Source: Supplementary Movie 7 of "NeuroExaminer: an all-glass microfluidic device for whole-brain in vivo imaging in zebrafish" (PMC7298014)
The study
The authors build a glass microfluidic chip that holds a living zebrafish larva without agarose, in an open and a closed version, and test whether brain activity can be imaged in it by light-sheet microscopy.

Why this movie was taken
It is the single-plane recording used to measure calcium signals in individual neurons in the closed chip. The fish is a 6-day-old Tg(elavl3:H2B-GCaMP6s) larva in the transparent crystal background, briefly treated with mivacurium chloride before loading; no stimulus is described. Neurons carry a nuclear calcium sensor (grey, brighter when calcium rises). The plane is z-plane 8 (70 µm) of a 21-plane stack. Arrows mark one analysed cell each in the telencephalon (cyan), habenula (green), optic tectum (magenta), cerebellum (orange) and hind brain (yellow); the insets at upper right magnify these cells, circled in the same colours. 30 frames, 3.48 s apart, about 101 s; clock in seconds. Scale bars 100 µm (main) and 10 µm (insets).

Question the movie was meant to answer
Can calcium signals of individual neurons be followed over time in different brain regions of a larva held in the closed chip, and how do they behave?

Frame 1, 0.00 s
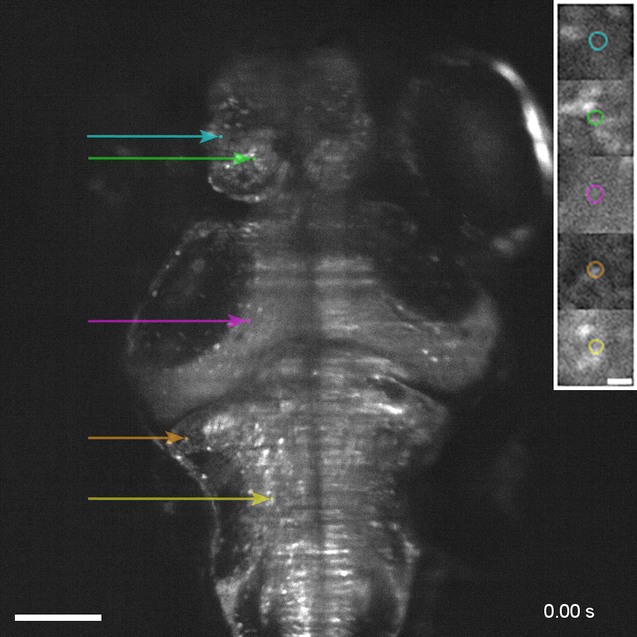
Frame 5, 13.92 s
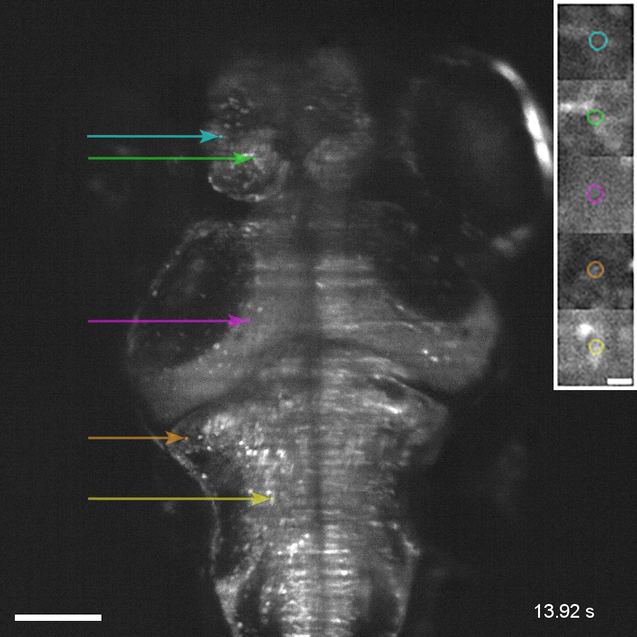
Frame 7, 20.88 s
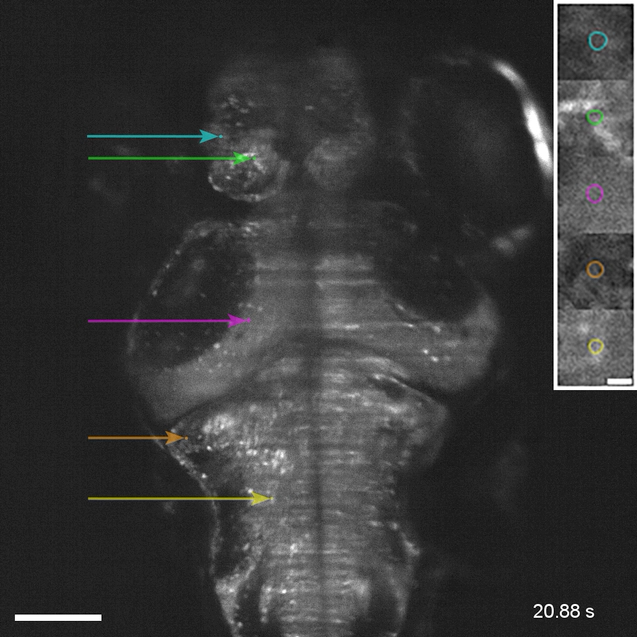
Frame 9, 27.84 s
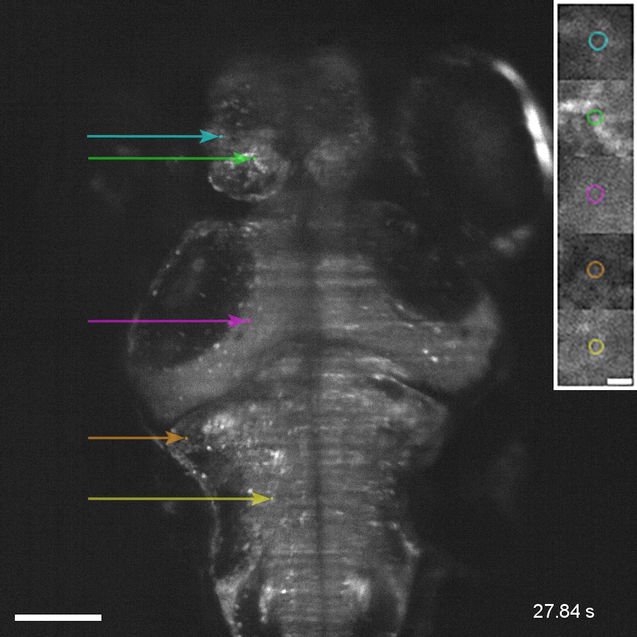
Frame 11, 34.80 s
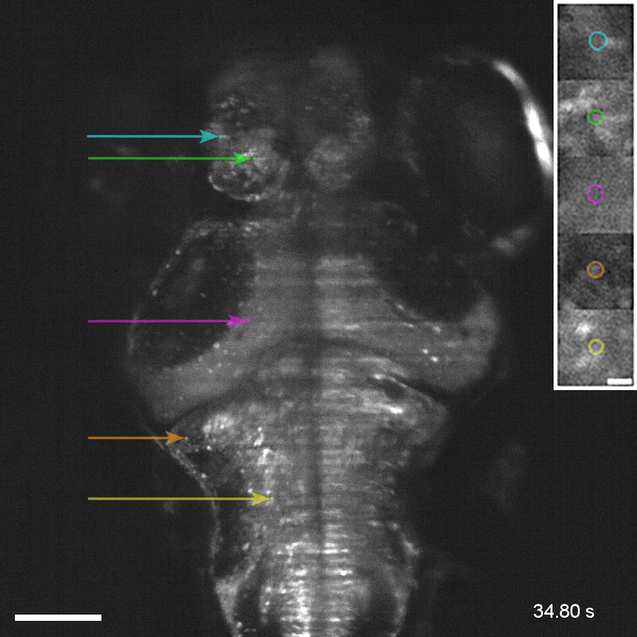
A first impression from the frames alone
Regular bilateral hindbrain bursts in an unstimulated larva, 21-24 s apart. Caudal midline nuclei and the right cerebellar patch brighten together at 34.80, 55.68 and 80.04 s, after an opening burst already under way at 0 s. No stimulus is described and mivacurium acts at the muscle endplate, so a central circuit is probably recruited repeatedly. A slow pacemaker, attempted swimming, or a response to light or confinement are all possible; none is tested here.

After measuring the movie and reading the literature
Hindbrain bursts wax, then stop, in confined larva
In an unstimulated, briefly paralysed fish larva held in a glass chip, hindbrain cells on both sides of the midline light up together every 20-35 seconds while some cell groups further out tend to light up in the gaps; the bursts fade out after about four and a half minutes.

What is not tested comes first: nobody recorded tail, motor nerve or oxygen, no atlas was used, and there is no undosed fish. Cause and mechanism below are inference.

What is seen: a larva in a closed glass chip, given no stimulus, repeatedly recruits much of its hindbrain. Caudal midline cells brighten by roughly 40-50% of raw grey value at 34.8, 55.7 and 80.0 s, after a burst already running at time zero. Left and right rise together (r = 0.975), and a patch at the right cerebellar border follows (r = 0.99). Lateral tectum and background do not, and motion is too small to explain it.

The reported regularity needs correcting. The movie is frames 21-50 of a longer recording, supplied as Movie 6. There, eleven bursts occur in 275 s at 21-35 s intervals, shrink and nearly cease for the remaining five minutes. A random process with a 17-21 s recovery time would look as regular. All three fish in the paper's brain movies that I measured burst on both sides (r 0.90-0.95), but on different schedules: the open-chip larva pauses for over six minutes and resumes; the third bursts every 21-50 s. Repeated bilateral bursting is shared by 3 of 3 fish; a 21-24 s clock by none of the other two.

The first reader missed lateral caudal groups that are brightest between bursts. Chosen on early bursts and counted on three later ones, they were brighter in the gap 3 of 3 times in all five planes of the Movie 9 fish, on both sides. In the main fish the count is 29 of 36 plane-side-bursts, clean on both sides only at 50 um. The open-chip fish does not repeat it, 3 of 8. They resemble the lateral medulla region L-MO, which is anticorrelated with swim vigor and recruited after futile struggles. Against this, position was matched by eye, and the groups dim instead of staying on when bursts stop.

Later, in one fish, lateral hindbrain brightens and paired caudal cells switch on from about 400 s. Low oxygen or stress is possible, untested.

The paper plots one hindbrain cell per closed fish (Fig. 2m, Supplementary Fig. 2d), two of whose peaks in Fig. 2m are these bursts; nothing I read describes synchrony or alternation. F0 was taken inside the opening burst.

Verdict: the bursts are real; repeated central recruitment is supported; a pacemaker is not needed. Spontaneous fictive swimming with hindbrain activity is established, so this is a new case of a known kind.

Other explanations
1. Autonomous slow hindbrain pacemaker (10%): for, CV 0.20 over 11 bursts; against, intervals change 35->21 s, the rhythm stops at about 275 s, two other fish are slower and irregular.
2. Light response (5%): for, blue light is visible; against a scan-locked response, volumes come every 3.48 s throughout while bursts come, stop and restart on no common schedule. Light as steady arousing drive is not excluded.
3. Oxygen or confinement stress (20% as a contributor): for, the review file implies no continuous flow, bursts die out, then lateral hindbrain brightens (left 93->148, right 67->124) and paired caudal cells switch on from about 400 s in this one fish; PMC13104814 links low oxygen to NE-MO activity and fewer swims. Against: the open-chip fish resumes bursting at 480 s; cells not identified; oxygen not measured.
4. Mivacurium acting on the brain, or its washout (5%): 1-min dose before loading; no undosed fish shown.
5. Seizure-like discharge (3%): for, synchrony; against, lateral tectum and forebrain mostly spared.
6. Movement, focus, flicker, splice or display artefact (2%) for the bursts: opposed by checks. For the gap-active pixels, an optical or image-fusion artefact is less firmly excluded (about 10%): background outside the fish varies by only 0.06-0.17 grey against 2-13 grey in most clusters, yet one outside region in Movie 9 is weakly anticorrelated (-0.39). Scatter may explain the small medial tectum rise (88->91).

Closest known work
Nearest opened paper: PMC12889612 (preprint, by passages): L-MO anticorrelated with swim vigor and spontaneously oscillatory in phase with swim initiation. Same: alternation of motor and lateral medullary activity. Differs: swims measured, virtual reality, routine bouts. Left as new: the same-looking alternation at 20-50 s in 2 closed-chip fish without task, and its ending in 1.
PMC12265949 (opened by passages): noradrenergic-astroglial signalling after futile swims drives L-MO; swimming ceases for tens of seconds. Differs: task-driven.
PMC4841782 (opened by passages): light-sheet imaging of spontaneous fictive swimming; left-right antiphase ARTR. Differs: here left and right are in phase (0.90-0.98). Notes fictive fish are sometimes inactive for longer periods.
PMC3620503 (opened by passages): correlated spontaneous populations under light-sheet; argues 488 nm scanning is effectively constant.
PMC13104814 (preprint, opened by passages): hypoxia, NE-MO, struggle-then-pause swims; oxygen measured there, not here.
Search listings only: PMC5608914 (self-oscillating hindbrain, saccades), PMC3625830 (embryonic brainstem waves).

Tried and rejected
Flicker, bleaching, saturation, drift and display scaling. A fixed 21-24 s period. Left-right alternation as in ARTR. First injected-shift test failed to recover the shift, replaced by one that did. Raw correlation of the two hand-drawn gap patches with the bursts was weakly positive (0.39, 0.13) before detrending. Gap-active groups in the open fish: not repeated (3 of 8). In the main fish 7 of 36 gap tests failed, including -13.5 at 40 um right and -6.9 at 70 um right. Persistent lateral-group activity explaining the late silence: rejected, it falls. Open-movie jumps are frequent and were not used to infer swimming. Searches for mivacurium with whole-brain imaging and for this alternation in immobilised fish found no direct match.

